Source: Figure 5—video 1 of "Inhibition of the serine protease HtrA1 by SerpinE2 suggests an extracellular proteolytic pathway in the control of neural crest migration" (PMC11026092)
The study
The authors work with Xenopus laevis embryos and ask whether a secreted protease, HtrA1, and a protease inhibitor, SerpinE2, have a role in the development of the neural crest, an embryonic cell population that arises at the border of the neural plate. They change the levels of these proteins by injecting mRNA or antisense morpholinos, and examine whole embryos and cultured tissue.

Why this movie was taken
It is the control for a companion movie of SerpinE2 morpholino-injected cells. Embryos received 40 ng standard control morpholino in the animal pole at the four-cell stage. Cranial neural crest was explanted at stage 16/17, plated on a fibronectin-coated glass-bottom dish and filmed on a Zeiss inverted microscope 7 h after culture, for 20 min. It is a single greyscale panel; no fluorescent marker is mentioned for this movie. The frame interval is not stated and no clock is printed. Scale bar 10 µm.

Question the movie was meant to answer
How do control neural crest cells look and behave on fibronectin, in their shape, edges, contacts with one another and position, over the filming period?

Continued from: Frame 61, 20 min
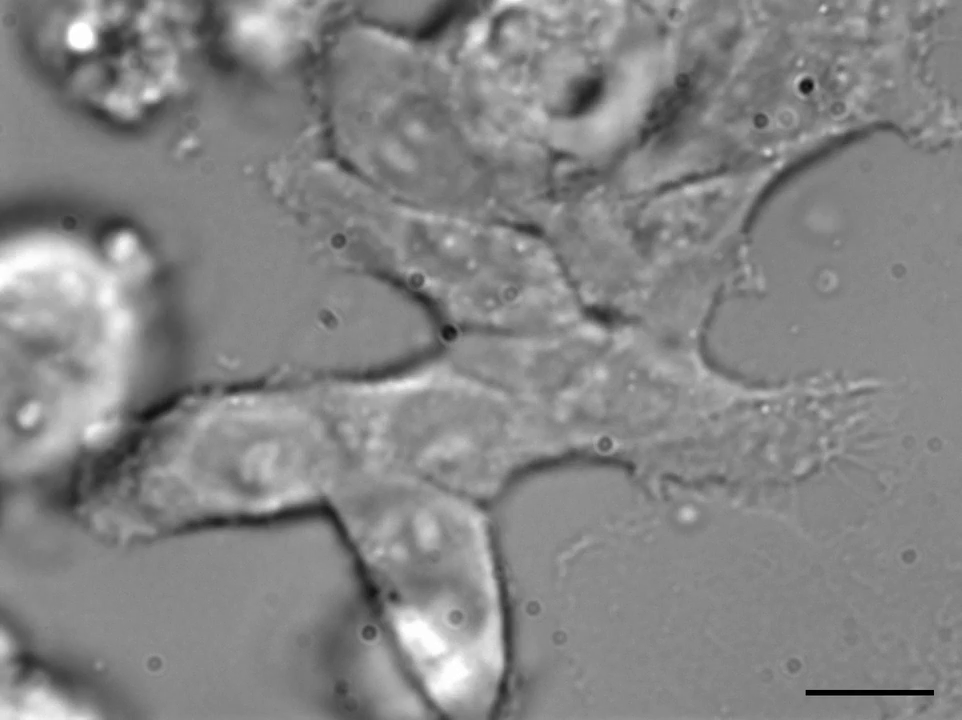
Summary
These cranial neural crest cells form a connected sheet: adhesion to fibronectin anchors the cells, neighbour contacts join them, and opposing protrusion and contraction reshape the free edges. Actin and myosin probably drive this, but neither is labelled. At 0 min the cells were already spread and polarised, with fringed lamellae and concave margins between pointed corners. Most of the fringe lost by 2 min reflects a focus change, since threads on the bare dish faded too. From 2 to about 16 min the right-pointing cell's lamella withdrew about 4 µm (roughly 0.3 µm/min) while its spikes stayed anchored to the dish. A rounded cell entered the cleft at 2–8 min, then was gone by 10 min, probably carried away by fluid, without the margin tearing or recoiling. A second rounded cell lay beside the left-pointing front from 14 min; what shows of that front at 18–20 min is where it was at 12 min. A small lamella appeared on the right-hand bay at 14 min and persisted. The whole field shifted about 3.5–4 µm, and specks stuck to the dish moved with the cells, so this was stage drift. The recording holds only 11 distinct images, about 2 min apart, so faster protrusion cycles are not sampled.

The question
Largely answered for this one field. Shape and edges are clear: control cells are flat, polarised and angular, with fringed ends and smooth concave sides (0, 6, 10 and 20 min). Contacts look stable: no spread cell separates, although dark clefts become clearer at some junctions, partly through focus. Edges keep changing, by retraction at the right-pointing front (2–16 min) and upper left (12–14 min) and by a new lamella in the right bay (14–20 min). Position hardly changes: nuclei stay within roughly half a micrometre of the dish specks, but 20 min is short. In the SerpinE2-depleted companion, the cells in view are instead yolk-filled balls, about 9–14 µm across, with no spread lamellae. That contrast fits failed adhesion or spreading, but it is one field each and does not show how SerpinE2 acts.

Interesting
1. The right-pointing cell's spikes lengthen because the lamella behind them retreats, not because they grow: their ends stay fixed relative to the dish. They are probably retraction fibres. Confidence is moderate to high for the movement and moderate for the identity. Test: track membrane and adhesion markers against substrate beads.

2. The left-pointing front stays in place beside a rounded cell (14–20 min), with no visible repulsion. Contact inhibition would predict withdrawal, but the rounded cell may float above or be dead, and its shadow hides the upper front. Confidence is low either way. Test: image membrane and actin reporters while placing live crest cells or inert beads at the front, with N-cadherin blocked or intact.

3. A thick, round body about 15 µm across stays within or above the upper sheet throughout, and its upper outline changes from one arc to two lobes between 6 and 10 min. It could be a poorly spread, dividing or dying cell, or one held by neighbours. Its identity is uncertain. Test: confocal stacks with membrane, chromatin and death markers.

